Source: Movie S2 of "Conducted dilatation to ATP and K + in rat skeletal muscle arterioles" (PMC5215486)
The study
The author isolates arterioles from the rat cremaster muscle, cannulates and pressurises them (80 mmHg, about 34.5 °C) so that they develop myogenic tone, and measures inner diameter at and away from the site where agents such as ACh, levcromakalim, ATP or KCl are delivered.

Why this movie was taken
It is the representative recording for luminal KCl. A parent arteriole with an intact bifurcation is held by three glass pipettes. Flow is started in the parent (0.5 µL/min) for 60 s, then isotonic 15 mM KCl with carboxyfluorescein, a fluorescent tracer of the solution, is pumped into daughter branch 1 (1 µL/min). Parent flow is meant to keep KCl out of the parent. Transmitted-light and fluorescence images were taken with a 10× objective at 1 Hz; the movie's playback timing and scale are not given. Which daughter is branch 1, and whether an inhibitor was present, is not stated for the movie.

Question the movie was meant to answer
Does arteriole diameter change when KCl is perfused into one branch, and if so where and when along the branch and parent?

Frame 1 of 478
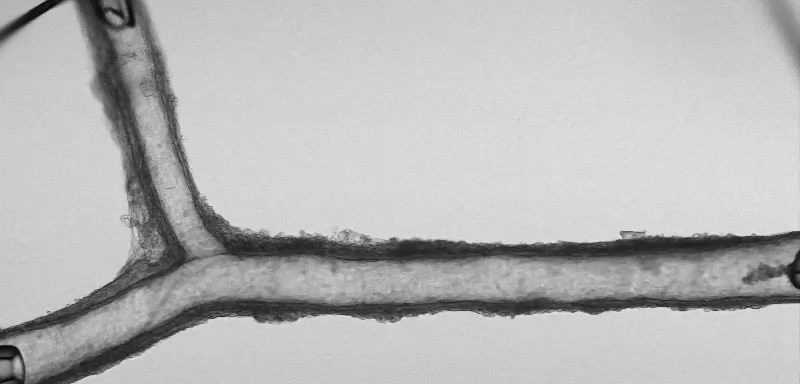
This is an isolated skeletal muscle arteriole with its bifurcation intact, its three arms tied to pipettes and meeting at a Y-junction. The long arm is probably the parent, though the frame alone cannot settle this. An endothelial tube lines the lumen, smooth muscle wraps around it, and loose adventitia clings outside as the ragged fringe. In pressurised arterioles generally, stretch depolarises the smooth muscle, calcium enters through voltage-gated channels, and the muscle contracts: myogenic tone. Gap junctions couple the cells, so a change in membrane potential at one site can spread along the wall.

Luminal KCl meets the endothelium first. In other work, raising K⁺ to about 15 mM can open inward-rectifier K⁺ channels (KIR), and in depolarised cells the outward current hyperpolarises them, which would relax the muscle. Larger rises depolarise and constrict. The experiment asks whether the branch responds, and whether the parent, kept free of KCl by its own flow, responds too.

For now, all three arms are open and continuous, with thick walls around fairly uniform lumens and no local constriction. That fits a vessel holding tone, although proving tone requires its fully relaxed diameter. No carboxyfluorescein is evident, so this appears to be the baseline before KCl arrives.

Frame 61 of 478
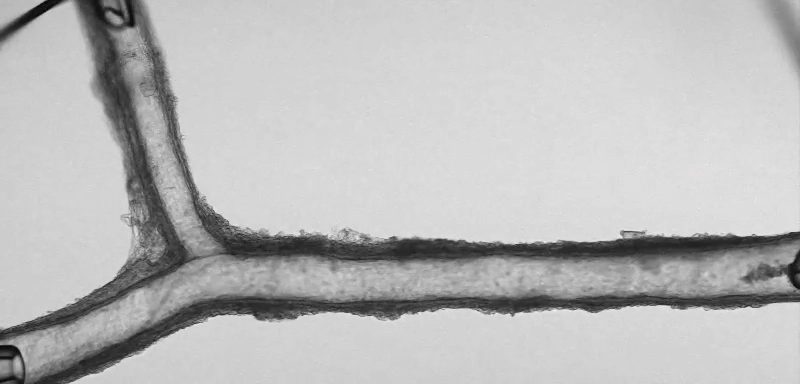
The arteriole narrows slowly through this interval. All three lumens lose about 6% of their width together, fastest at the start and slowing toward the end, and the outer walls draw in by a few percent too. Smooth muscle is therefore probably still gaining a little tone, with pressure-driven depolarisation and calcium entry slightly ahead of K⁺ efflux and calcium removal, though membrane potential and calcium are not measured. The narrowing is smooth, with no travelling constriction and no rhythmic vasomotion.

No carboxyfluorescein is evident in any arm, so there is still no sign that KCl has arrived. Parent flow may already be on, but clear fluid carries nothing that would reveal it. If it is on, its shear on the endothelium has not dilated the vessel. The baseline is thus a slow drift in the constricting direction: a later widening that follows the tracer would run against it and could not be a continuation of it.

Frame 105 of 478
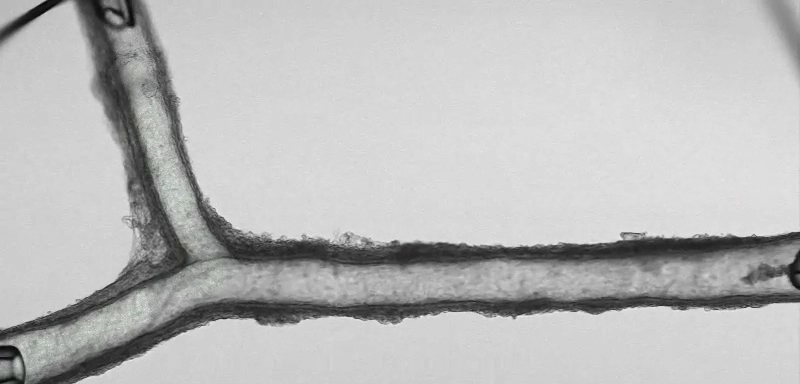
Carboxyfluorescein, and so presumably KCl, has begun to fill the arteriole, and the upper daughter is already dilating. A faint tracer signal appears about midway through this interval in the lumens of both short arms and extends up to the junction, while the long arm stays clear. This supports the long arm being the parent: its flow would hold KCl back and carry it from branch 1 out through the other daughter. The signal is too weak, and rises too nearly together in both arms, to say which is branch 1.

The upper daughter's slow narrowing stops as the tracer appears. Its lumen then widens, slightly at first and quickly over the last few frames, to about 17% above its width just before tracer, along its whole measured length. The lower daughter gains about 6%. Smooth muscle relaxation, as KIR-driven hyperpolarisation would produce, is a good candidate, but added flow or pressure begins at the same time. The parent is pushed a little, both walls shifting the same way, and its lumen does not widen, so nothing yet indicates a conducted response.

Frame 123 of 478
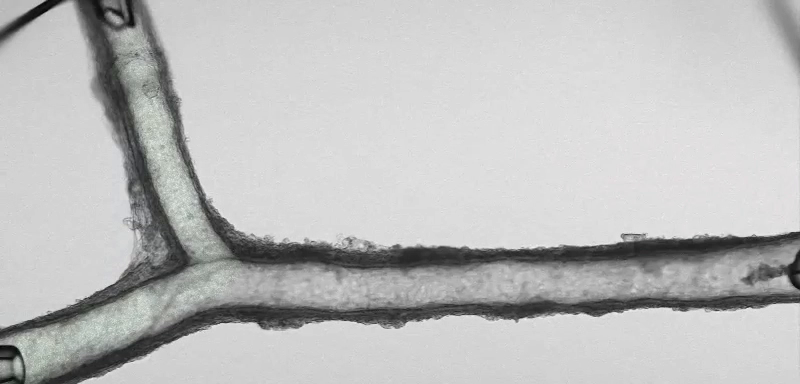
Both daughters keep relaxing as the KCl solution builds up in their lumens. Carboxyfluorescein strengthens in both up to the junction, while the upper daughter's lumen reaches about 30% above its pre-tracer width and the lower daughter's about 18%. Smooth muscle loosening its grip under constant pressure would produce this, and KIR-driven hyperpolarisation is a plausible cause. The continuing widening fits active relaxation better than an instant elastic stretch, but the added inflow could still contribute through pressure or shear.

The parent's lumen stays free of tracer, so its outflow is still confining the solution to the daughters. Both parent walls move the same way, away from the upper daughter, so most of the movement is displacement; relaxing, pressurised daughters may be lengthening and pushing the junction. In the last few frames the far wall begins to outrun the near wall, and the lumen next to the junction gains about 4%, with less farther along. That would be the start of a response beyond the tracer, possibly a signal conducted along the wall, but it is still small.

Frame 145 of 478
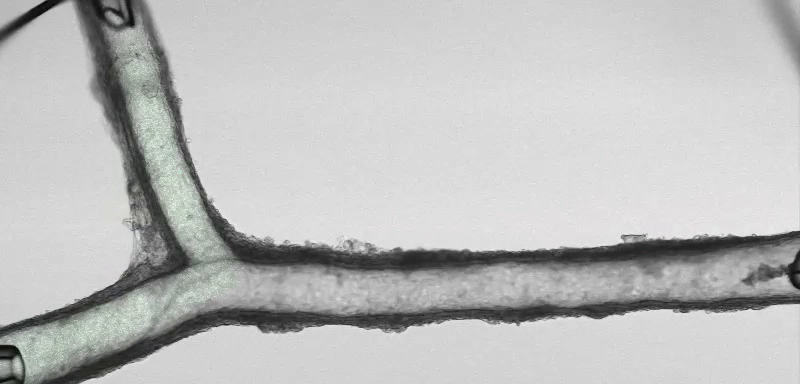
The parent is now dilating too, although KCl tracer has not visibly reached its lumen. Soon after the previous frame its far wall moves out faster than the near wall over a handful of frames, and widening then slows. The lumen ends about 13% above its pre-tracer width near the junction, 9% midway and 6% toward its pipette. The stretch beside the junction leads the rest by a few frames, as expected for a signal arriving from the daughters.

Carboxyfluorescein continues to build up in both daughters and still stops at the junction, so the parent's outflow is probably keeping most KCl away from its endothelium. A likely explanation is that KIR-driven hyperpolarisation in the exposed daughters spreads through gap junctions, mainly along the endothelium, and closes voltage-gated calcium channels in the parent's smooth muscle, a route described in other microvessels [PMC8861442]. Membrane potential is not measured, however, and a pressure rise from the daughter infusion could also distend the parent.

Both daughters also go on widening, the upper to about 43% and the lower to about 27% above their pre-tracer widths, so KCl-exposed and unexposed segments relax at the same time.

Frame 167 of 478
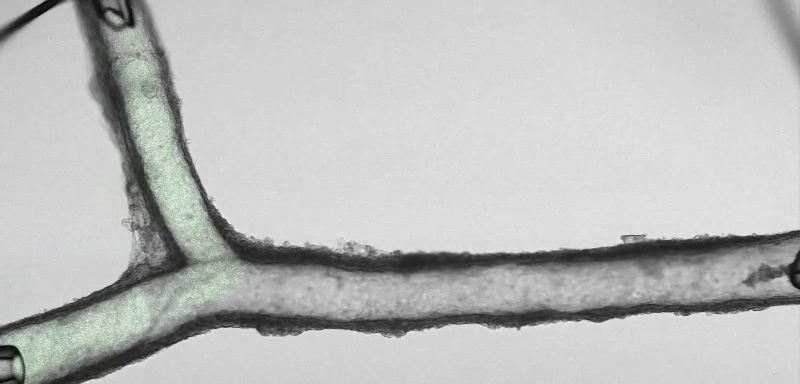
The parent keeps dilating while its lumen stays free of tracer, and it does so in a burst. Little changes for the first half of this interval, then over about eight frames the whole arm widens together, and widening slows again. Its lumen gains about 8% on average and ends roughly 16–22% above its pre-tracer width. The stretch toward the pipette gains as much as the stretch near the junction, so this burst does not visibly fade with distance. Both daughters widen over the same frames, the upper to about 55% and the lower to about 37% above their pre-tracer widths.

Carboxyfluorescein grows stronger in both daughters, yet its edge holds at the junction, so parent flow still appears to keep KCl from most of the parent endothelium. Hyperpolarisation spreading through gap junctions and lowering calcium entry along the parent would explain a widening shared by the whole arm. A pressure change would also act everywhere at once, and the movie does not say what set the pace of the burst. The gradual rise in K⁺ and slow muscle relaxation probably account for the overall rise.

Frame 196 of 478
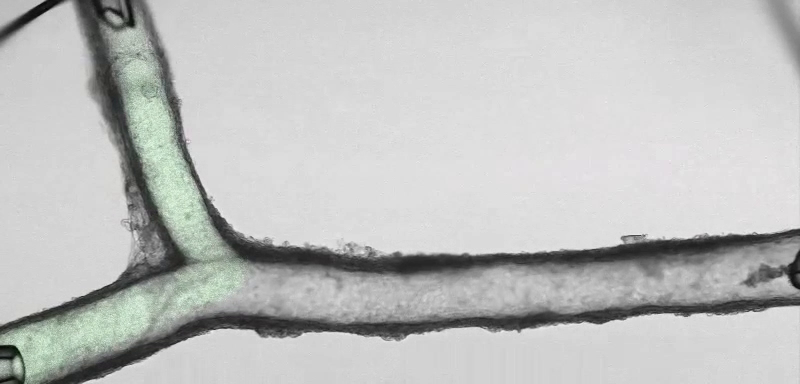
The parent keeps relaxing while its lumen stays clear of tracer. Beyond the junction its far wall moves out further and the near wall follows by less, slowly for most of this interval and faster in the last frames, so the lumen reaches roughly 20–30% above its pre-tracer width. The upper daughter is now gaining only a few percent, at about 61% above its pre-tracer width, although carboxyfluorescein inside it keeps strengthening. Its smooth muscle may be near its limit of relaxation, or KIR activation may have levelled off. The lower daughter gains a little more, to about 46%.

In the lower daughter, tracer lies mainly on the side facing the upper daughter, and a clearer strip follows the opposite wall near the junction. This looks like two laminar streams side by side, with parent fluid carrying the KCl out. The upper daughter is thus probably branch 1, and the lower one the outflow arm. Such washout makes direct K⁺ exposure a weaker explanation for the parent's widening and favours spread of hyperpolarisation through gap junctions, though shear or pressure could still contribute.

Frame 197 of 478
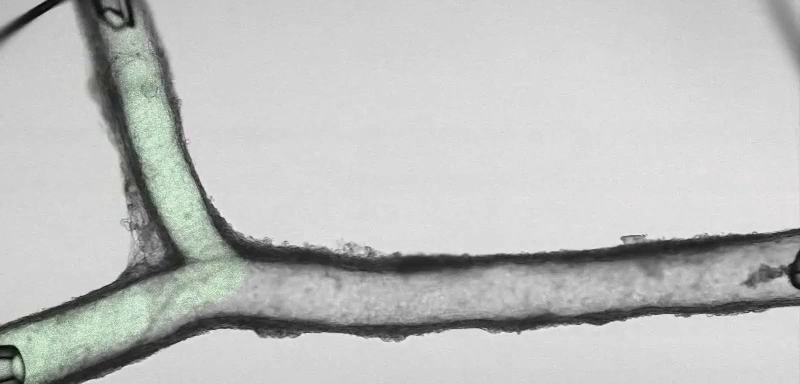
The parent widens visibly within this single frame. Its far wall moves outward along the whole arm while the near wall scarcely follows, adding about 3–4% to the lumen and bringing it to roughly 24–34% above its pre-tracer width. The daughters barely change, the lower one gaining well under 1%, and carboxyfluorescein still fills them and stops where the parent begins.

A step this quick is not paced by KCl concentration, because the tracer does not jump with it. Smooth muscle normally takes seconds to relax, so the wall may have been held back, perhaps by its adventitia or ties, and then released, or pressure may have risen briefly. Uneven frame timing is another possibility. The step therefore adds little evidence for or against conducted hyperpolarisation, but the tracer edge shows that the added width did not come with visible KCl entry into the parent.

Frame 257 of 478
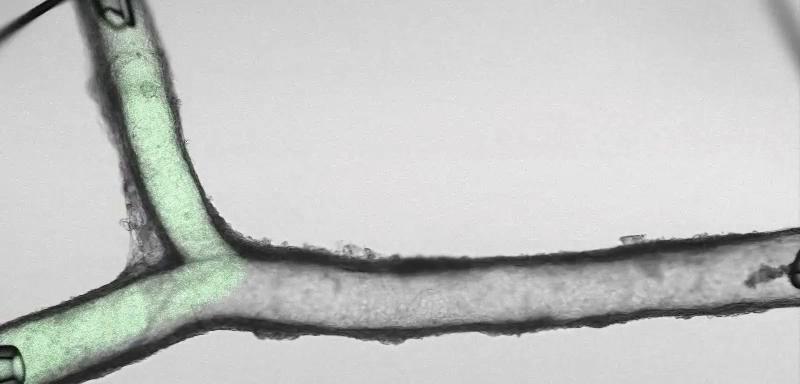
The arteriole approaches a dilated plateau. The parent's lumen gains about 3–6% more over this long interval, ending about 41% above its pre-tracer width near the junction and about 31% toward its pipette. The upper daughter adds only about 3%, at roughly 65% above its pre-tracer width, and the lower daughter about 2–3%, at roughly 50%. Neither arm reconstricts.

In other work, K⁺ can also hyperpolarise cells by stimulating the Na⁺/K⁺-ATPase. In porcine coronary arterioles exposed to K⁺ from outside, the pump drove an early transient dilation, while the sustained phase needed KIR channels [PMC11941845]. The maintained dilation here therefore leans toward KIR, but without an inhibitor it cannot separate them.

Carboxyfluorescein still fills the daughters, ends at the parent's mouth and leaves a clearer stream along the lower daughter's outer wall. The washout is stable, and the parent's width is unlikely to depend on K⁺ creeping upstream. If the parent pump delivers a constant flow, shear in the parent should fall as it widens, so shear alone is a weak reason for it to stay wide; a steady pressure rise could still hold it. Whether tone returns when KCl stops will be informative.

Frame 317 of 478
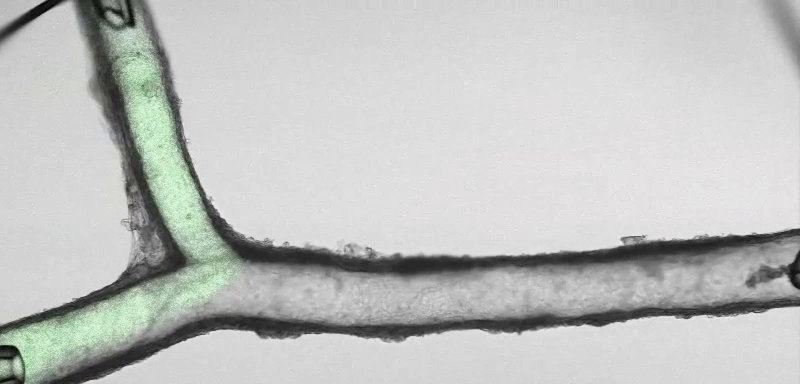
The arteriole reaches its widest point early in this interval and then starts to regain tone. The parent first widens a little more, to about 43% above its pre-tracer width near the junction and 34% toward its pipette, and holds for a while. Near the middle of the interval the trend reverses in all three arms together, quickly at first and then more slowly. By the end the upper daughter has narrowed by about 6% from the start of the interval, the lower daughter by about 6% and the parent by about 5%. Smooth muscle is probably contracting again as membrane potential drifts back toward depolarised values, though neither potential nor calcium is measured.

The flow changes slightly later. After narrowing has begun, the carboxyfluorescein stream thins at the junction, its edge pulls back from the parent's mouth, and the clear stream along the lower daughter's outer wall broadens. Parent fluid is taking a larger share of the outflow, probably because the KCl infusion is weakening.

Tracer in the upper daughter stays as bright as before, so loss of tracer from the lumen did not trigger the narrowing. Fading of the K⁺ response itself, or an early fall in infusion pressure or shear not yet visible in the stream, could have.

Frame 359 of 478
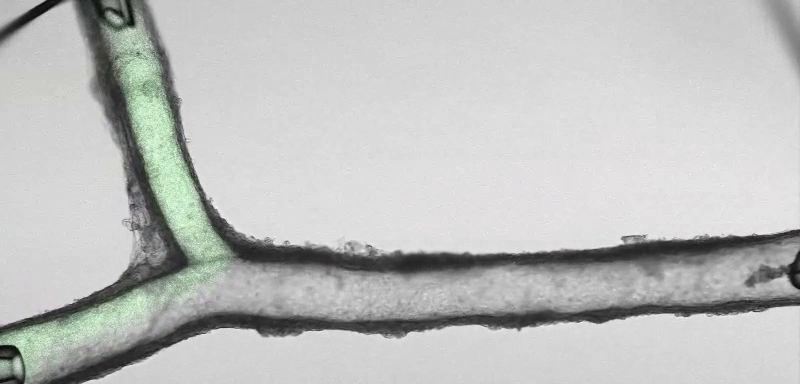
The arteriole goes on regaining tone at a steady pace. Over this interval the upper daughter, the lower daughter and the parent each narrow by about 5–6%, and the parent's far wall moves back toward the upper daughter farther than the near wall does. Some of the parent's movement is recoil of the whole arm, probably because the branches are shortening again, but its lumen narrows as well. The gradual course fits smooth muscle recontracting as calcium entry resumes better than an instant elastic collapse, although a slowly falling inflow pressure could look the same. Every arm is still clearly dilated, the upper daughter by about 46% and the parent by about 17–28% over their pre-tracer widths.

The carboxyfluorescein stream keeps thinning in the lower daughter and withdrawing from the parent's mouth, so KCl infusion has probably dropped further relative to parent flow. Yet the upper daughter is still full of tracer at unchanged brightness. Perhaps K⁺, being smaller, leaves across the wall faster than the dye once inflow slows, or perhaps shear or pressure from the infusion supported part of the dilation. Tracer alone may not report K⁺ exposure reliably here.

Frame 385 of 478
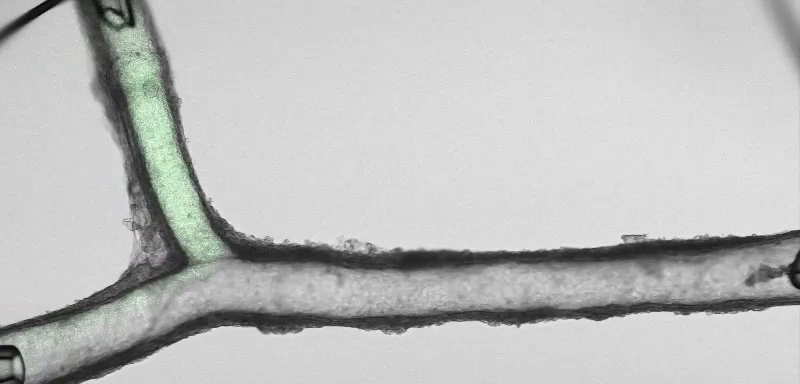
The arteriole keeps regaining tone, with the upper daughter narrowing by about 6%, the lower daughter by about 5–6% and the parent by about 4–5% over this interval. The parent's far wall moves back toward the upper daughter farther than the near wall does. Smooth muscle contracting again as hyperpolarisation fades and calcium entry resumes would explain this, though neither is measured.

The flow in branch 1 now briefly reverses. Carboxyfluorescein disappears from the lower daughter, and clear fluid pushes up into the lower half of the upper daughter for a few frames. The tracer then advances back to the junction and leaks into the lower daughter again, before this outflow weakens once more. The branch 1 infusion has probably almost stopped, so small pressure differences decide which way the solution moves. None of the arms jumps in width with these swings, which argues against inflow pressure simply stretching the vessel; a slower shear effect remains possible.

The upper daughter ends the interval still full of bright tracer, probably moving little. If K⁺ there is still raised, its narrowing is unexpected, unless K⁺ has left across the wall or lost flow contributes.

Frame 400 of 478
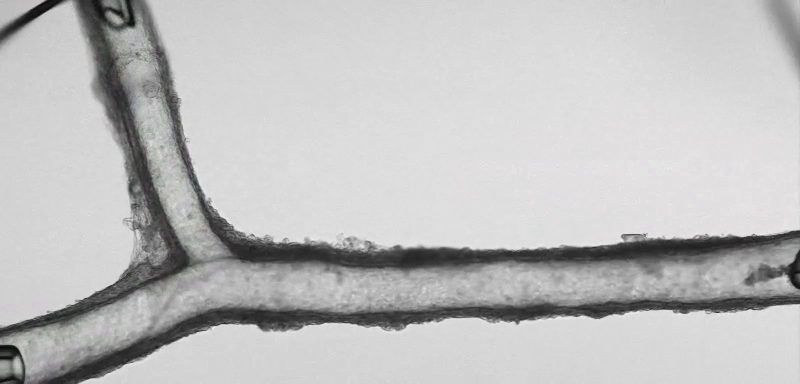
The upper daughter is now cleared of KCl solution, which backs up toward its own pipette instead of draining through the junction. Carboxyfluorescein disappears first beside the junction, returns partway, then retreats up the whole branch within a few frames, leaving only a faint trace. Clear parent fluid has therefore probably entered as branch 1 flow reversed, and its endothelium should be back near resting K⁺. This movement also strengthens its identification as branch 1.

The walls answer with faster narrowing. Once the tracer has gone, all three arms narrow at almost twice their earlier rate, so that in this short interval the upper daughter loses about 7%, the lower daughter about 5–6% and the parent about 4–5%. This is a steepening slope rather than a jump in width, which fits smooth muscle recontracting as KIR-driven hyperpolarisation fades and calcium entry rises. The parent speeds up together with branch 1 although tracer never visibly filled it, as a conducted signal would predict, though falling pressure or shear could act on both. The earlier narrowing began before this washout, so loss of luminal KCl cannot be its only cause.

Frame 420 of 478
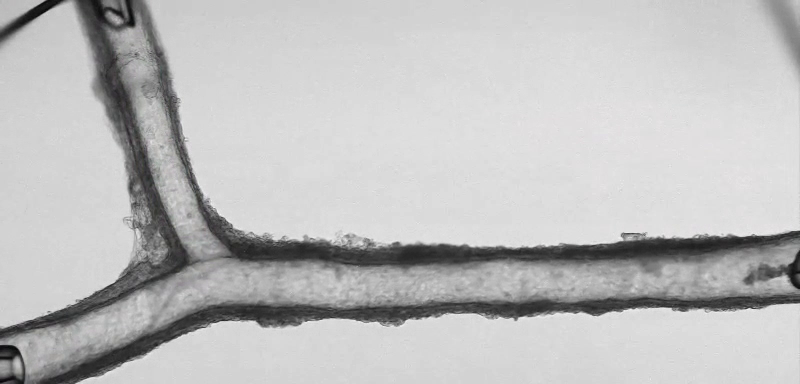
All three arms are now regaining tone strongly, with little or no tracer left in any of them. The upper daughter narrows most, by about 10%, the lower daughter by about 7% and the parent by about 5–7%. Along the stretch beyond the junction the parent's far wall moves back toward the upper daughter, while the near wall follows by more than half as much; that shared part is recoil of the whole arm. By the end the parent is within a few percent of its pre-tracer width, whereas the upper daughter is still about 15% above it.

With clear fluid in branch 1, its endothelium is probably back near resting K⁺. KIR current should then decline, the hyperpolarisation spreading into the parent should fade, and calcium entry should let smooth muscle recontract in both. Narrowing is fastest at the start, just after the flow reversal, and then eases without a sudden step, which fits muscle recontraction better than purely elastic recoil. Slow loss of shear-induced relaxation or falling pressure could still contribute. Because some narrowing began before washout, timing alone does not prove the electrical explanation.

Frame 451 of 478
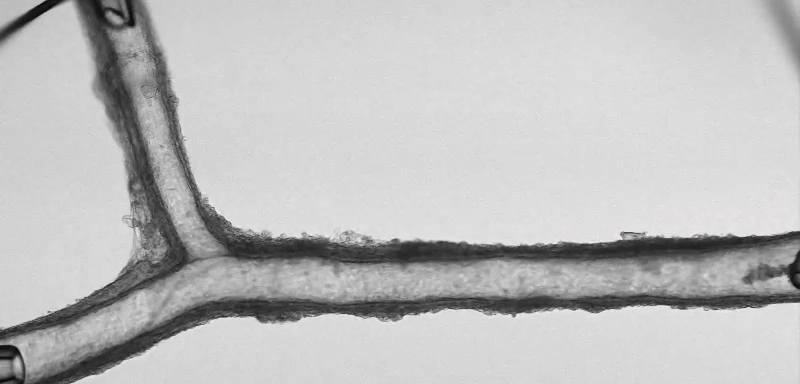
The arteriole is still regaining tone and slowing as it does. The upper daughter narrows by about 12%, the lower daughter by about 8% and the parent by about 5–8%. By the end the upper daughter is back near its pre-tracer width, and the parent is a few percent below its own. The parent's far wall keeps moving toward the upper daughter, and the near wall follows by somewhat more than half as much, as the bowed arm straightens.

All three arms remain essentially free of tracer, so the vessel contracts without any further visible change in the solution. Fading hyperpolarisation would let voltage-gated calcium entry rise and the smooth muscle shorten, and continued narrowing this long after washout favours active contraction over elastic recoil. The slowing suggests the muscle is approaching its balance with pressure. The KCl-exposed branch recovers the most because it had dilated the most, as a reversal of K⁺-driven relaxation would predict. Loss of flow-dependent relaxation could still contribute.

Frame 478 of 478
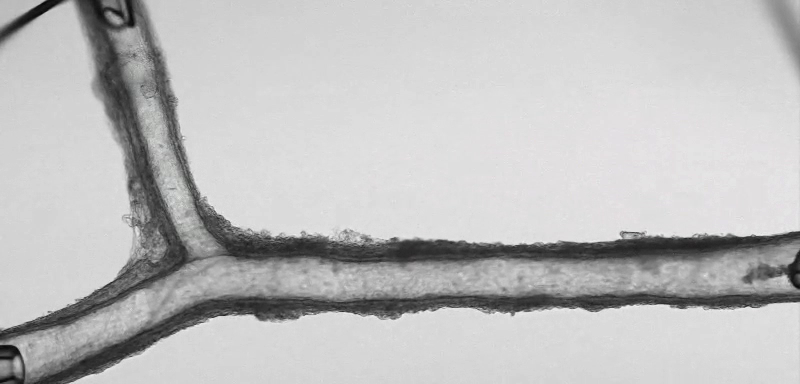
The arteriole is still tightening, but only slowly, so recontraction is nearly complete rather than finished. Over this last interval the upper daughter narrows by about 5%, the lower daughter by about 4% and the parent by about 2–4%, and the rate is still falling. The parent ends about 5–7% narrower than just before tracer arrived, and the upper daughter about 4% narrower. Tone has therefore overshot slightly, or the slow tightening seen before KCl has carried on underneath. No clear tracer signal returns, and no rhythmic vasomotion appears.

Over the whole movie, the daughters and then the parent dilated strongly while KCl solution ran through the daughters, by about 65% in the upper daughter, 50% in the lower and 30–45% along the parent, although tracer never visibly filled the parent. Narrowing started while tracer was still present and steepened when it washed out. That pattern fits KIR-driven hyperpolarisation conducted along the wall, with slow muscle mechanics setting part of the pace. Without membrane potential, a KIR blocker or a flow-only control, shear and pressure remain possible contributors.

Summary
This arteriole has an endothelial lining and a smooth muscle coat that sets its diameter against pressure. Before KCl, all three arms tightened slowly by about 6% and nearly levelled off (frames 1–83). Tracer, and presumably KCl, appeared in both daughters at about frames 84–91. Its layered outflow and later reversal identify the upper daughter as probably branch 1.

Branch 1 stopped tightening as tracer appeared and widened quickly from about frame 99. The lower daughter, which carries the outflow, followed closely. The parent was first only pushed aside, then widened from about frame 120, starting beside the junction, while its lumen stayed free of tracer. It widened partly in quick steps (about frames 121–129, 156–163 and 195–198) whose cause the movie does not show. At the peak, near frames 259–267, inner width was about 65% above its pre-tracer value in branch 1, 50% in the lower daughter and 30–45% along the parent.

All arms began to narrow together at about frame 287, shortly before the tracer stream visibly thinned (from about frame 300–312). Tracer backed out of branch 1 at about frames 392–395, and narrowing then nearly doubled in rate in every arm. By frame 478 all arms were slightly narrower than just before KCl and still tightening slowly. KIR-driven hyperpolarisation spreading through gap junctions is a plausible mechanism, but was not measured.

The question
The movie answers this clearly for where and in what order, and only partly for cause. Diameter increases in branch 1, the outflow daughter and the parent during KCl perfusion. Branch 1 is about 17% wider by frame 105, when the parent has not changed. The parent is about 6–13% wider by frame 145 and is widest near frame 266, along its whole visible length, although tracer stops at its mouth. No constriction to KCl precedes the dilation; the slow early tightening began before any tracer. The response is reversible and quickens its return on washout.

This supports a response beyond the KCl-exposed site. Pressure, shear and unseen K⁺ spread are not excluded, and endothelial KIR channels have themselves been linked to shear sensing [PMC8861442]. Other vessels need not behave alike: in pressurised rat mesenteric arteries, raised external K⁺ gave only modest, inconsistent dilation without hyperpolarisation [PMC4221422]. Seconds cannot be assigned without the playback timing.

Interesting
1. The parent bows between its fixed ends during dilation and straightens on recovery (frames 1, 257, 478), while the pipettes stay still. Relaxation may let the wall lengthen as well as widen. I am confident of the bowing, less of its cause. Tracking wall landmarks during KCl, a pressure step and calcium-free dilation would test it.

2. Narrowing begins at about frame 287 while branch 1 is full of bright tracer, and speeds up when the tracer leaves (frames 393–400). There may be two parts: an early fading of the response, or of infusion-driven shear or pressure, and a later part that follows K⁺ washout. K⁺ could also leave across the wall faster than dye. The timing is fairly certain, the explanation is not. Infusing tracer without raised KCl, stopping flow with KCl held inside, and measuring K⁺ would separate these.

3. Parent dilation extends far from the junction, declining only from about 45% beside the junction to about 30% toward its pipette (frames 255–270). In the paper's other movie, an ACh pulse outside an unbranched arteriole dilates it by about 40% near the site and about 14% toward the far end. KIR in the parent could amplify the arriving signal, as proposed for other endothelia [PMC8861442], or pressure could act along the whole arm. Confidence is low to moderate because the pipette restrains one end. Diameter profiles and voltage recordings with barium, endothelial damage or flow-only controls would discriminate.

